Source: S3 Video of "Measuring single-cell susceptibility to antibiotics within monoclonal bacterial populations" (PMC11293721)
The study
The authors trap single E. coli cells, or a few at a time, in about 500 stationary 2 nl water-in-oil droplets on a microfluidic chip. They image the droplets with different amounts of the antibiotic ciprofloxacin to relate each droplet's starting cells to its later state.

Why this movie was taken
It follows the contents of individual droplets over time under a sub-MIC dose of ciprofloxacin (7 ng/mL). The nine panels (3 x 3) are nine separate droplets chosen as representative, each held in a square well 120 µm wide. The bacteria are E. coli W3110 carrying a red fluorescent protein (mRFP, induced with IPTG), shown in greyscale: bright signal is bacteria. The printed clock runs from 00:00 to 24:00 h over 49 frames, so about 30 min per frame. The chip is kept in place, so each panel is the same droplet throughout. The length of the white scale bar is not stated for this movie (it is 50 µm in a related figure). Whether frames are widefield or confocal projections is not stated.

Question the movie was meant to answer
What happens to the number, shape and arrangement of the bacteria in each droplet over time under this dose, and how do droplets differ?

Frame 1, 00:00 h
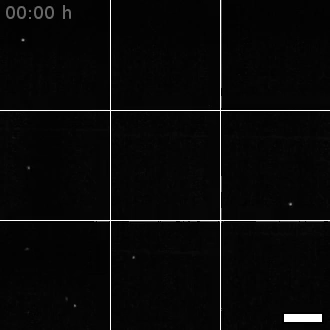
Each droplet is a sealed 2 nl culture in which one or a few *E. coli* and their descendants live on a fixed supply of medium and ciprofloxacin. An untreated cell elongates, copies its chromosome and divides at its middle. Ciprofloxacin traps gyrase and topoisomerase IV on cut DNA. From other work, the resulting breaks induce the SOS response, whose SulA protein blocks the FtsZ division ring, so a damaged cell can keep growing as a filament. At 7 ng/mL, below the MIC, damage and repair should be closely matched, so small differences between founders could decide whether a lineage divides, filaments or stalls. Isolation keeps each of these outcomes separate.

The populations are at their founding stage. Single compact mRFP-bearing cells, or possibly undivided pairs, occupy the top-left, middle-left, middle-right and bottom-middle droplets, while the bottom-left droplet holds about three separate cells, two of them dim. No cell is drawn out into a filament, so no division block shows yet. Uneven brightness may reflect differing mRFP content or depth in the droplet. The other four droplets show no clear cell; they may be truly empty, as random loading predicts, or hold a founder too dim or out of focus to detect.

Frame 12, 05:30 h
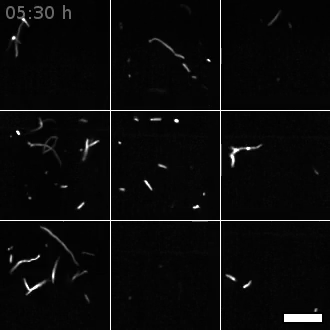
The lineages are growing, but growth and division are coming apart to different degrees in different droplets. Through about 2 h most visible cells stay compact while numbers rise. By 3 h rods in the bottom-left droplet are lengthening, and by 05:30 it holds filaments tens of micrometres long. This delay fits DNA damage building up until SOS, probably through SulA, blocks division while wall and protein synthesis continue. Brighter mRFP supports continued synthesis, though induction, maturation and focus also contribute.

The block is uneven even among relatives. The middle-left droplet mixes long, curved filaments with short cells, whereas the centre droplet holds mainly short rods, so its cells are probably still dividing. In the middle-right droplet, elongated cells have stayed together since about 3 h; its forked shape is more likely touching filaments than branching.

All four seemingly empty droplets now contain bacteria, so their founders were missed at the start. The bottom-middle droplet showed a longer rod at 04:30 but only faint spots now, so cells probably move out of focus and counts are minimums.

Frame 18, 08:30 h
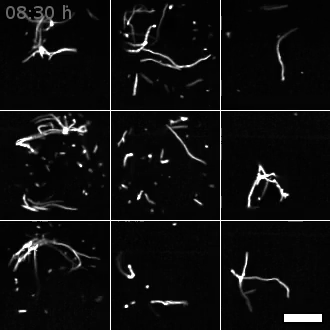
Biomass keeps rising, but in most droplets it now goes mainly into elongation, as expected if SOS holds back septation while wall synthesis continues. The top-right and bottom-right droplets, which held short rods, now contain filaments or end-to-end chains roughly 60-90 µm long, with the bottom-right ones already joined in a cross. The centre droplet still has many short cells, but long filaments are evident by 08:00, so its lineage is only partly spared. In the middle-left droplet small cells have multiplied beside the filaments, which suggests division continues in some relatives; whether these come from short cells or pinch off filament ends cannot be traced.

The filaments are also gathering into bundles and star-shaped clusters. In the middle-right and top-left droplets these clusters shift and rearrange yet largely persist, favouring adhesion or entanglement over chance overlap; surface adhesins such as antigen 43, or DNA from lysed cells, are possible glues. The middle-right cluster vanished at 06:30 and returned at 07:00, and the bottom-middle droplet now shows clear filaments, so dark intervals mean cells out of focus, not death.

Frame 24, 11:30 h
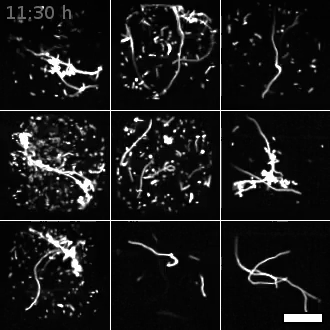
Division has resumed, or become dominant, in part of the population, so numbers now rise mainly through short cells. These have multiplied steeply in the middle-left droplet, especially by 11:00, and clearly in the bottom-left, top-left and top-right droplets, where few were visible at 08:30. The filaments persist alongside them, some now spanning most of a droplet, so the division block has not lifted everywhere. Short cells probably come from relatives that repaired their DNA and shut off SOS, or from filaments budding short cells at their ends, as reported elsewhere under ciprofloxacin; half-hour sampling cannot separate these. Resistant mutants arising in several droplets this early seem less likely.

The bottom-middle and bottom-right droplets remain sparse and almost wholly filamentous, the clearest split so far. In the middle-right and bottom-left droplets the clusters have become thick and knobbly, probably because short cells stick to the filaments, which strengthens the case for adhesion and hides cells from counting.

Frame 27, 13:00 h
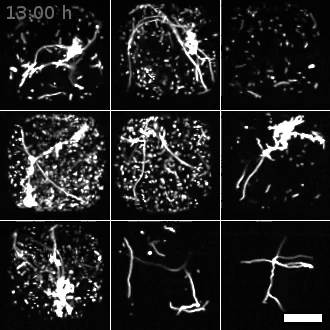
Short, dividing cells now drive growth in the middle-left and centre droplets, where free cells rise at each time point until they fill much of the volume. They also increase in the top-middle and bottom-left droplets. Long filaments persist among them, so division and its block still coexist under one shared dose.

The filament clusters behave as joined structures. In the middle-left droplet a junction with two smooth filaments and two thick, knobbly arms keeps its layout from 12:00 while changing orientation, which argues strongly against chance overlap. Only some arms are coated, so stickiness probably differs between cells; phase-variable antigen 43 could do this, though it remains a guess. The middle-right cluster thickens while free cells stay few, so attachment may retain much of its progeny.

The bottom-right droplet still shows only joined filaments, so bundling does not require many short cells. The top-right filament, visible at 12:30, is absent now; loss of focus, lysis or fragmentation cannot yet be separated.

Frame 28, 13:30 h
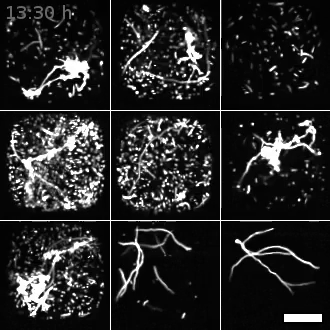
Division and its block continue side by side, and the droplets are drawing further apart. Short cells have become denser in the middle-left droplet, where they now partly hide the filaments, and free cells also increase in the top-middle droplet. These lineages are probably keeping pace with DNA repair well enough to let FtsZ rings form. The bottom-right droplet still shows only filaments, and the bottom-middle one very few short cells, so their biomass stays in undivided cells. The extra filaments in the bottom-middle droplet probably came into focus as well as grew.

The filament assemblies are flexible but cohesive. The bottom-right cross has swung into a fan while its arms remain joined, and the middle-left junction keeps its layout. The top-left and middle-right clusters have compact cores with filament arms still attached, which suggests that contacts can tighten or rearrange.

The top-right droplet again shows mostly short rods and no long filament, making a brief focus loss less likely, though lysis or fragmentation remains unseen.

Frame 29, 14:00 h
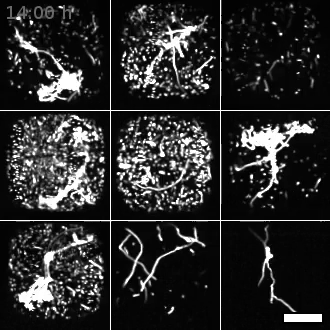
The filaments are being drawn into tighter assemblies while short cells keep dividing around them. In the top-middle droplet, filaments that lay mostly apart at 13:30 meet again in a star whose arms include one smooth and one knobbly. Similar stars were present there between 10:00 and 12:00, so this is probably a lasting assembly folding back together or returning to one plane, though new contacts are possible. The middle-right aggregate has thickened again while free cells remain few, consistent with it retaining or recapturing progeny. The bottom-left cluster has compacted but keeps its stalk.

The filaments are also strongly mobile. The bottom-right fan has narrowed into a lengthwise bundle, although almost no short cells are visible there to stir it, so flagella on the filaments or slow droplet flow are likelier drivers. The middle-left junction is no longer recognisable; a thick curved bundle suggests it folded, though dense short cells could hide arms.

Dim elongated cells are visible in the top-right droplet, but at roughly 30-40 µm they are far shorter than the filament of about 100 µm seen at 12:30. Division into shorter pieces or lysis therefore remains at least as likely as focus loss.

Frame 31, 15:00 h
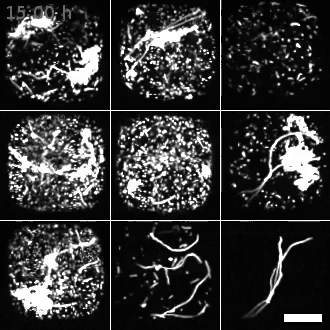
Division is now releasing more short cells even in lineages that kept most of their biomass in filaments. Free cells increase around the middle-right cluster and in the top-left droplet, so the middle-right aggregate retains only part of its progeny. The bottom-middle droplet, still dominated by filaments, also shows more short rods, perhaps budded from filament ends, although focus could contribute. The bottom-right lineage still shows no free cells.

Aggregation is increasing too. The middle-right cluster has folded from spread arms into a dense mass with smooth filaments looping from it, and compact clumps appear in the centre droplet, probably as growing density makes sticky cells collide more often. The top-left droplet now has two large clusters, so its aggregate has either split or been joined by one previously out of view.

The bottom-right bundle opened into separate arms at 14:30, then closed into visibly parallel strands. Its tightening at 14:00 was therefore reversible flexing about lasting contacts, not steady compaction.

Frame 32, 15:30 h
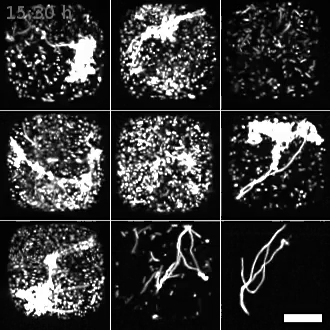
Filaments are regrouping even where short cells are scarce. In the bottom-middle droplet, arcs that lay largely apart at 15:00 now share a junction, with arms running partly side by side. Filaments there already met in a star between 10:00 and 11:00, and again at 13:30, so contacts among long undivided cells either persist out of view or break and re-form; either way they do not need many short cells as glue. Its free rods have not clearly increased, leaving the suggested budding unsupported.

Established contacts flex but hold. The middle-right aggregate has unfolded into a broad knobbly mass with a thick stalk, yet its smooth filaments still meet at a fork, and their previously separate ends now converge at a tip. The bottom-right bundle has loosened into loops still joined near one end, again without visible free cells.

Short cells keep multiplying in the top-middle and top-right droplets. The top-middle filament pair now lies within a thicker, knobbly arm, consistent with bundling plus cell attachment. The top-left droplet shows one large cluster again; the other may have merged or left focus.

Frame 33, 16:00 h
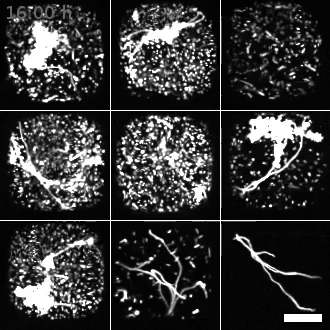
The filament assemblies are turning and flexing as joined bodies, while division of short cells continues around some of them. The top-left aggregate has crossed its droplet and swung round with a filament tail still protruding, as expected if adhesion holds it together while flow or flagella move it. The bottom-right loops have closed into a cable with separate arms at one end, another reversible flexing, and with still no free cells its division block looks nearly complete. The middle-right aggregate barely moved, perhaps because its bulk is now wedged against the droplet edge.

In the bottom-middle droplet, more filaments now meet at a shared base, extending the regrouping seen at 15:30. More short rods are visible there too, which makes some division or budding plausible again, though focus remains an alternative.

Smooth filaments now emerge from the thick middle-left and top-middle arms. At least in the middle-left droplet, this favours masking by short cells over the folding I suggested at 14:00.

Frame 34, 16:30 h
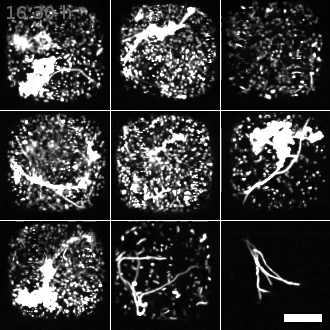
Short cells keep accumulating beside the undivided filaments. In the bottom-middle droplet free rods are more numerous again, the second rise in a row, so division or budding is now likelier than a focus effect alone. Free cells also increase around the middle-right and top-left aggregates. The bottom-right lineage still releases none; its cable has reopened into a fan whose shorter look and dim tip suggest tilting out of focus, not shrinkage.

Adhesion keeps large assemblies together. In the middle-left droplet the thick arm still runs towards the cluster on the opposite side in one arc, a layout already present at 15:00, with smooth filaments still emerging, so the same body has held for at least an hour and a half. Irregular strings of clumped cells appear in the centre droplet, probably sticky cells gathering on partly hidden filaments. In the middle-right droplet the two smooth filaments have gained a cross-link near the stalk.

The top-left droplet's main aggregate has shifted with its tail attached, and a second, blurred one is visible, so the mass missing at 15:30 more likely left focus than merged.

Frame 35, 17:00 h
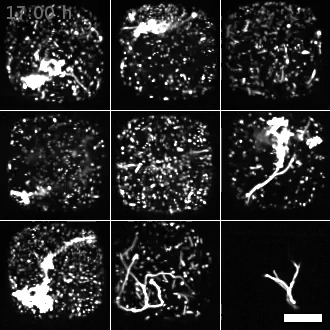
The lineages probably did not lose cells here, although far fewer are visible in the top-middle and middle-left droplets. The long middle-left arc is reduced to one bright clump, with faint haze near its former opposite arm. One lobe of the middle-right aggregate has likewise faded to haze while its stalk and fork stay sharp. Such a sudden drop in separately sealed droplets, with the bottom-left population still dense, fits a change in focal depth, perhaps with cells settling or moving, better than mass lysis; some death cannot be excluded.

The filament assemblies keep flexing about lasting contacts. The bottom-right fan has swung over into a compact Y, still joined at its base and still without free cells, so its division block persists. The bottom-middle filaments have curled into connected loops, with short and moderately elongated rods around them, so division and elongation still coexist there. The top-left aggregate retains its tail, but its thinner, perforated outline may be a different optical slice rather than dispersal.

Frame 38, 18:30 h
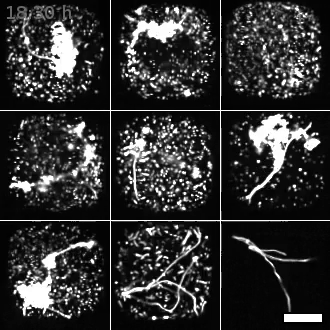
Most of the biomass missing at 17:00 is coming back into view, so that loss was mainly cells leaving focus, and net growth is now clear in two lineages. The middle-left arc returns piece by piece from 17:30, the hazy middle-right lobe sharpens, and the top-middle droplet refills with short cells around a larger aggregate, although the middle-left and centre droplets still show less signal than at 16:30. In the top-right droplet, elongated rods give way to a dense population of short cells whose visible area roughly doubles between 17:00 and 18:30, so division probably now outpaces the SOS block there. Short cells also multiply around the bottom-middle filaments, which pass from loops through a crossed bundle to a fan.

The bottom-right lineage remains the opposite extreme. Its compact Y opens into joined filaments reaching roughly 100 µm, which suggests tilt or folding had hidden their length, and still no free cells appear.

Adhesion keeps linking cells: a middle-right filament bridges the stalk and the side clump, and a centre filament carries a cluster at one end. The top-left aggregate crosses its droplet and turns as one body, its tail still attached.

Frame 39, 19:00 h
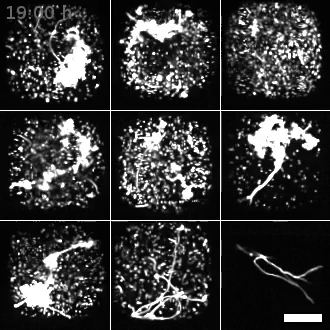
Short cells keep multiplying and gathering into clumps, while the undivided filaments go on flexing as joined bodies. In the top-middle droplet free cells now spread into the sparse zone below the aggregate, and small clumps appear along the opposite edge. The centre droplet shows a knobbly string ending in a clump, and the middle-left arc is thicker and more continuous. Denser populations probably collide and stick more often, though cells returning to focus could add to this.

Aggregates differ in mobility. The top-left mass has turned and changed outline with a filament still attached, whereas the bottom-left and middle-right assemblies barely moved, perhaps because they are large enough to press against the droplet edge. The middle-right side clump now looks more fully joined.

The bottom-middle filaments have regrouped into loops sharing a base. The bottom-right arms have folded into near-parallel strands with a hairpin bend, still without visible free cells, so that division block persists.

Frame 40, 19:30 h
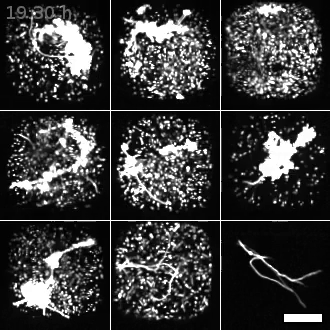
Short cells are still multiplying, and they now fill the interior of the top-middle droplet, sparse at 19:00, and crowd more densely around the bottom-middle filaments. Half an hour allows about one division at most, so mixing or cells returning to focus probably adds to the rise.

Adhesion now reaches the mostly short-celled top-right lineage, where a compact clump sits at the droplet edge, larger than the small one seen before. In the centre droplet the clumps have regrouped into one elongated mass and a separate cluster trailing a smooth filament.

The middle-right aggregate has swung into the droplet's middle with its side clump still joined, while its long stalk shows only as a short curved tail, probably folded, tilted or masked. This weakens my idea that size had wedged it against the edge. The bottom-middle loops have opened into a branched network that still shares junctions. The bottom-left assembly barely moved, and the bottom-right filaments flexed only slightly, still without free cells.

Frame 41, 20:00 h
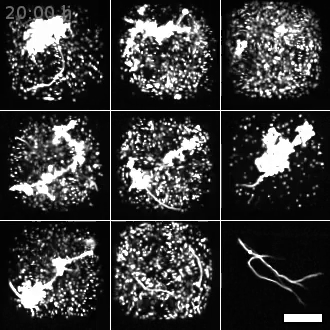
Most short-celled populations are holding their density, while the bottom-middle one still rises slightly, so adhesion now changes the droplets more than division does. In the middle-left droplet the knobbly arc is better defined, with a thick forked end, and a clump that lay just inside it is no longer separate, so it probably joined. The centre droplet's elongated mass has swung and extended, while its other cluster keeps its filament.

The top-left aggregate has crossed its droplet again as one compact body, now showing a long filament tail. In the top-right droplet the edge clump has gone and two others appear, so sticky clumps there either move freely or enter and leave focus.

The bottom-middle network now shows only two separate filaments among dense short cells. Its contacts may have broken, which would make some junctions weaker than I assumed, or the links are hidden.

The bottom-right filaments barely flexed. Their total visible length has not exceeded its 13:30 value in any later frame, so elongation has probably stalled there too, although tilt and overlap hide some length. Still no free cells appear, so this lineage now seems neither to divide nor to grow much.

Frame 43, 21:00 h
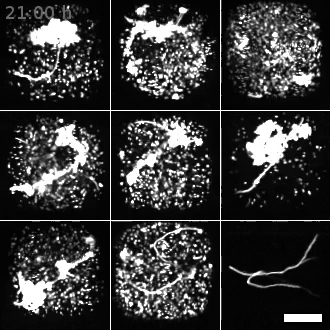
The short-celled populations show no clear rise in density, so net growth may be slowing as the sealed medium is used up, although saturated aggregates could hide new cells. Mechanical linkage is now more evident than division. In the centre droplet the elongated mass and the filament-bearing cluster have traded sides, turning through roughly half a circle while keeping their mutual arrangement. They are therefore probably one body joined by a thin or hidden filament, not the separate clusters I described at 19:30, though a shared swirl of fluid could carry both.

The bottom-middle filaments formed a bent, connected path at 20:30 before again looking like two arcs, so their links at 20:00 were more likely hidden than broken. The middle-right stalk has re-emerged longer and straighter, fitting earlier folding or masking. The bottom-right filaments have swung round with their junction intact, arguing against settling; no free cells appear, so their division block persists.

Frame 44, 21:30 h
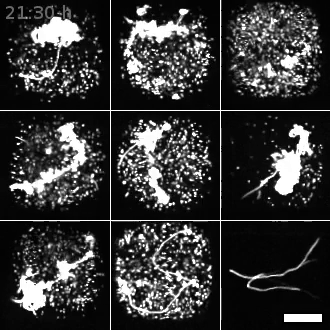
The aggregates are turning as linked bodies while short-cell numbers show no clear rise, as at 21:00. In the centre droplet the cluster, its filament and the elongated mass have all rotated roughly 60° in the same sense, and clumped cells now show along the gap between the two masses. This supports one linked body, although flow or flagella may still provide the turning force.

In the bottom-middle droplet the two arcs again form one bent path, about 250 µm long, ending in a cell clump. That favours persistent links that are sometimes hidden. Undivided filaments, joined or overlapping end to end, probably make up this path, since no cell boundaries can be resolved.

The middle-right aggregate has swung and looks narrower, but its side clump and stalk remain attached, so this is probably reorientation or folding rather than loss of cells. The bottom-right filaments barely changed and still show no free cells, so division there remains blocked.

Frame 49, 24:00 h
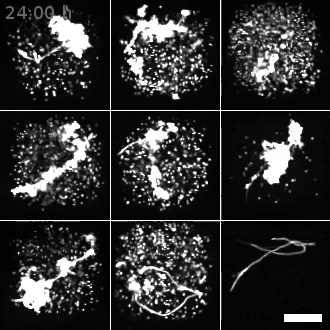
The droplets end the day as non-expanding cultures, with their different responses to one dose still intact. Visible free cells now decline in several of them between 21:30 and 24:00: by about half around the middle-right aggregate, by about a fifth in the top-left and bottom-left droplets and somewhat less in the centre, while the middle-left hardly changes. Exhausted medium probably stops growth; capture by aggregates, settling out of focus or fading mRFP could explain the decline, and death remains possible without a viability marker.

Adhesion still reorganises cells. In the top-right droplet, two clumps give way to one irregular mass that roams and changes shape, probably by merging. The centre droplet's linked masses keep their layout but have nearly stopped turning. The middle-right tail becomes shorter and beaded, perhaps through cell attachment, tilting or fragmentation.

The bottom-middle filaments keep one sharp corner throughout and fold into a loop, supporting a lasting junction. The bottom-right filaments swing and bend without lengthening and grow somewhat dimmer, still with no free cells. That lineage held short rods before its filaments, so it may have divided early, but it has shown no free cell since about 10:30: it built substantial biomass and then stopped both dividing and growing.

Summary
Each droplet is a sealed culture in which growth and division can separate. Ciprofloxacin traps gyrase and topoisomerase IV on cut DNA. From other work, the SOS response then blocks the FtsZ ring through SulA while the cell keeps elongating (PMC9839882).

Few cells were visible at 00:00, and all nine droplets had shown bacteria by 04:00. Most visible cells stayed compact until about 2 h. Filaments appeared from about 04:00 and dominated growth in most droplets by 08:30. Short cells multiplied beside them from about 09:00, steeply by 11:00, probably from relatives that had repaired their DNA or from filaments budding at their tips, as seen elsewhere under low ciprofloxacin (PMC9839882). Filaments and short cells gathered into aggregates that turned and flexed as joined bodies. From about 20:00 most short-celled populations stopped rising, probably because medium ran low, and by 24:00 visible free cells had declined in several.

The bottom-right droplet held short rods before its filaments, so early division is possible. No free cell appears there from about 10:30, and its visible filament length never exceeds the 13:30 value, so growth stalled too.

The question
Partly answered. Visible bacteria increase from none to about three per droplet (00:00) to dense populations in most, as compact cells are joined by filaments, then by many short cells and aggregates (13:30, 16:00). Droplets differ strongly: the bottom-right stays filamentous, the top-right becomes mostly short-celled, the middle-right concentrates cells in one mass, and the bottom-middle gains short cells late (19:30, 24:00).

Shape and arrangement are clear. Numbers are not, because founders were missed, aggregates saturate and cells leave focus; the 17:00 drop occurs across the whole treated chip (S2) and recovers by 19:00. Nine selected droplets cannot give outcome frequencies. The untreated chip movie (S1) shows compact clumps in many droplets within 12.5 h, so aggregation does not need the drug. Thin strands stand out only on the treated chip, which fits drug-induced filamentation, though that view is too coarse to resolve cells. Cell death remains untested without a viability marker.

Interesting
1. Filaments may scaffold aggregates. Junctions persist through bending, and some arms become knobbly while others stay smooth, suggesting variable stickiness. Cohesion is well supported, but untreated clumping shows that the drug is not required and may mainly change the aggregates' shape. Antigen 43 is a plausible glue, since W3110 aggregates through it and needs motility to do so (PMC5056481); DNA from lysed cells is another, shown with a wall-targeting drug (PMC11427687). Neither is tested here. Test with *flu* and *fliC* deletions, DNase, and untreated droplets at this magnification.

2. One dose gives lasting lineage differences: bottom-right filaments persist to 24 h without visible free cells, whereas top-right becomes short-celled after showing filaments. The contrast is clear, its cause uncertain: founder damage, repair capacity, drug uptake or mutation. Test with an SOS reporter, finer time-lapse, and recovery, re-exposure and sequencing of droplet contents.

3. Free cells thin around the middle-right aggregate by more than half between 19:30 and 24:00 while the aggregate persists. Milder thinning occurs in several other droplets, so part of it may be shared settling, fading or focus change; capture and death remain possible for the rest. Test with z-stacks, viability dye and two-colour mixtures. Whether capture protects cells could be tested by raising the dose after aggregation and comparing survival inside and outside.

